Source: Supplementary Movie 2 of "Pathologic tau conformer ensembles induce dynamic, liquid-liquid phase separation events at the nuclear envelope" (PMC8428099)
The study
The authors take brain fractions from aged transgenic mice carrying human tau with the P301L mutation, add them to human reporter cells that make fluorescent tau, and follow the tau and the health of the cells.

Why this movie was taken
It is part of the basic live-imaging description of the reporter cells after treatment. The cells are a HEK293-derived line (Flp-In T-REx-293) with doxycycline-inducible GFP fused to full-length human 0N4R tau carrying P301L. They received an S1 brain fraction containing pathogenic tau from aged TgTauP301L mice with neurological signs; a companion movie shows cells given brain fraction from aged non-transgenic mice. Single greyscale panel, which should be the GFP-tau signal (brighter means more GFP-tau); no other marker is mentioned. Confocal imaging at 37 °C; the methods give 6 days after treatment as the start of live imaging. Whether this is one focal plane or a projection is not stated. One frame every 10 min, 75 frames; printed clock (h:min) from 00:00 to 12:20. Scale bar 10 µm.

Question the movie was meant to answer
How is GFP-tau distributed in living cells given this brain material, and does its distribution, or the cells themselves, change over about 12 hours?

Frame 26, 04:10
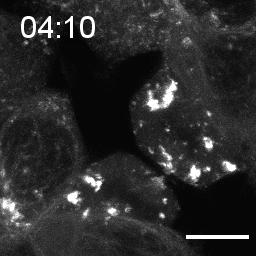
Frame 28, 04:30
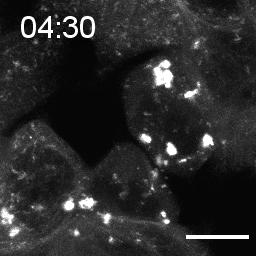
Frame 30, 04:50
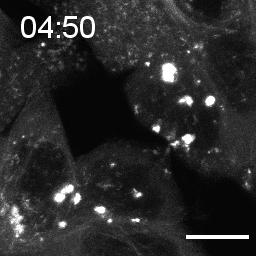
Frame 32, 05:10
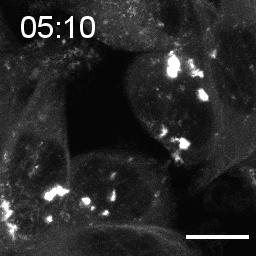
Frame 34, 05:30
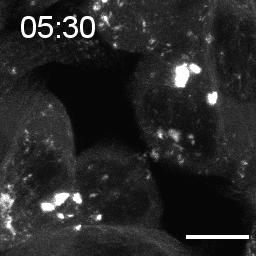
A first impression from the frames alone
Daughters lose the fine tau grain after division and regain it over hours. Seen: before mitosis the central cell's cytoplasm is densely granular. At about 04:30-05:30 the upper daughter looks smoother and dim outside its large deposits. From about 07:00 fine granules become more evident, and by 09:30-09:50 they are dense beside the deposits. The large mass persists meanwhile. Inference: mitosis may sweep small assemblies into large ones, after which the small population is rebuilt by shedding from deposits, new seeding, fresh GFP-tau synthesis, or tau returning to microtubules. If so, division could reset the size distribution of assemblies. Flattening into the focal plane after division could also restore visible grain.

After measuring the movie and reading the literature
Tau specks merge at cell division, then reappear
In two dividing cells given diseased-mouse brain material, fine tau specks thinned out as large clumps formed at the start of division; in one well-followed daughter cell the specks became dense again two to four hours later, in a single focal plane.

What could not be tested comes first. There are no z-stacks, photoconversion, synthesis block or microtubule marker, and no other opened movie shows a seeded cell of this kind dividing. The mechanism and the source of the returning specks are therefore open.

What is seen: fine tau grain is lost at entry into mitosis in 2 of 2 dividing seeded cells. In the central cell, specks fall from 15 to 5 per 1000 px within 40 min of the nucleus disappearing, as bright clumps form. A brightness-scaled count shows a smaller fall, from about 8.5 to 4.9, so the fixed threshold exaggerates it. The reader placed the loss in the daughters; it starts in the mother. A second cell stays granular until its own division two hours later, then falls from 9.6 to 2.4, scaled 7.2 to 3.4. That stagger within one field argues against a focus or display fault.

The return is clear in 1 of 3 daughters. The upper daughter stays near 4 until about 05:30, begins to rise near 05:50 and averages 9.8 from 07:00 on, against 12.7 in the mother; only 1 of 14 later samples falls in the early range. SD and CV do not show the change. The lower daughter recovers late and irregularly, and the second cell's daughter swings between 2.9 and 17.7, so neither is a firm repeat.

Controls: an unseeded dividing cell has almost no specks until a late filament-bearing region scores 6.4. A seeded cell with no division seen keeps its grain for 16 h apart from single low frames. Both fit a link to seeding and division, but each is one cell.

Best explanation: mitosis lets small assemblies coalesce, and interphase rebuilds them. New seeding, dispersal from deposits and re-spreading all remain possible; deposit area is saturated and does not decide. Flattening into the focal plane is the main rival for the return, about 0.3.

The source prints stills of this movie, says small inclusions fuse, and notes that such cells divide. It does not, in the passages read, link fusion to mitosis or mention regrowth; Fig. 2 and Supplementary Figs 1 and 2 do not show it either. The nearest other papers opened cover inheritance or secondary seeding. The cited fusion/fission paper could not be opened, so "not found in print" means not found in ten searches of the open literature.

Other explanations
1. Flattening or focal-plane change (about 0.3 as main cause of the return). For: apparently one plane, daughter rounded early, ROI moves from above to below the nucleus, background rises, SD and CV unchanged. Against: nucleus and deposits stay in plane; scaled count also doubles; the top cell's grain is sharp at the same time. Not excluded.

2. Ordinary tau returning to microtubules (about 0.1). For: tau is on filaments in the control, and one late filament region scored 6.4. Against: unseeded daughters show filaments, not granules, within about 30-50 min of cleavage, whereas specks return after about 2 h. Different cells, so weak.

3. Noise, compression, threshold or display scaling (below 0.1). Smooth neighbours and most control frames score near zero. But the fixed threshold exaggerates the loss in the central cell: scaled loss is roughly 8.5 to 4.9.

4. Random fluctuation or ROI choice. Movie 12 has single lows of 4.0 and 5.8, but the daughter stays at 2.9-5.1 for five consecutive sampled frames, and only 1 of 14 later samples falls within the early range.

5. Neighbour's grain overlapping (about 0.05 for the upper daughter; more likely for the lower and top daughters, which abut granular cells).

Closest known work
Nearest paper opened: PMC8428099 (source). Same movie, fusion of small into large inclusions, division of inclusion-bearing cells. Left as new: timing of the merging at mitotic entry (2 of 2 cells) and return of the fine population (1 of 3 daughters clear). Its reference 41 (fusion and fission in T40/P301L-GFP cells) is the most important unread paper; an attempt to open what I believed was it failed and a last search did not find it.

PMC12934672 (preprint, passages): HEK293T biosensor; cytoplasmic tau aggregates coalesce, some cells pass mitosis, VCP-dependent secondary seeding makes nuclear aggregates. Differs: nuclear aggregates, no loss and return of cytoplasmic grain in passages read.

PMC11910105 (passages): full-length tau assemblies persist through HEK293 divisions; clonal inheritance only.

PMC6048315 (passages): NM-GFP aggregates passed to both daughters; other protein, no size reset.

Not opened, search abstracts only: PMC9894937 and PMC7363153 (disaggregases make small tau seeds); PMC12562719 (tau phosphorylation in mitosis); PMC4061010 (aggregate fusion and segregation in dividing fission yeast).

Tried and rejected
SD and CV as grain measures: negative, reported. Deposit area as evidence for shedding: saturated, plane-dependent, mostly falls before the return; inconclusive. Regain in the second dividing cell: measured at frames 58-75, swings between 2.9 and 17.7, so not counted as a clear repeat. Whole-field defocus: rejected, adjacent grain stays sharp. 4RD-YFP movies as replicate: no suitable division in sampled frames. Reading ref. 41: not in the open collection.

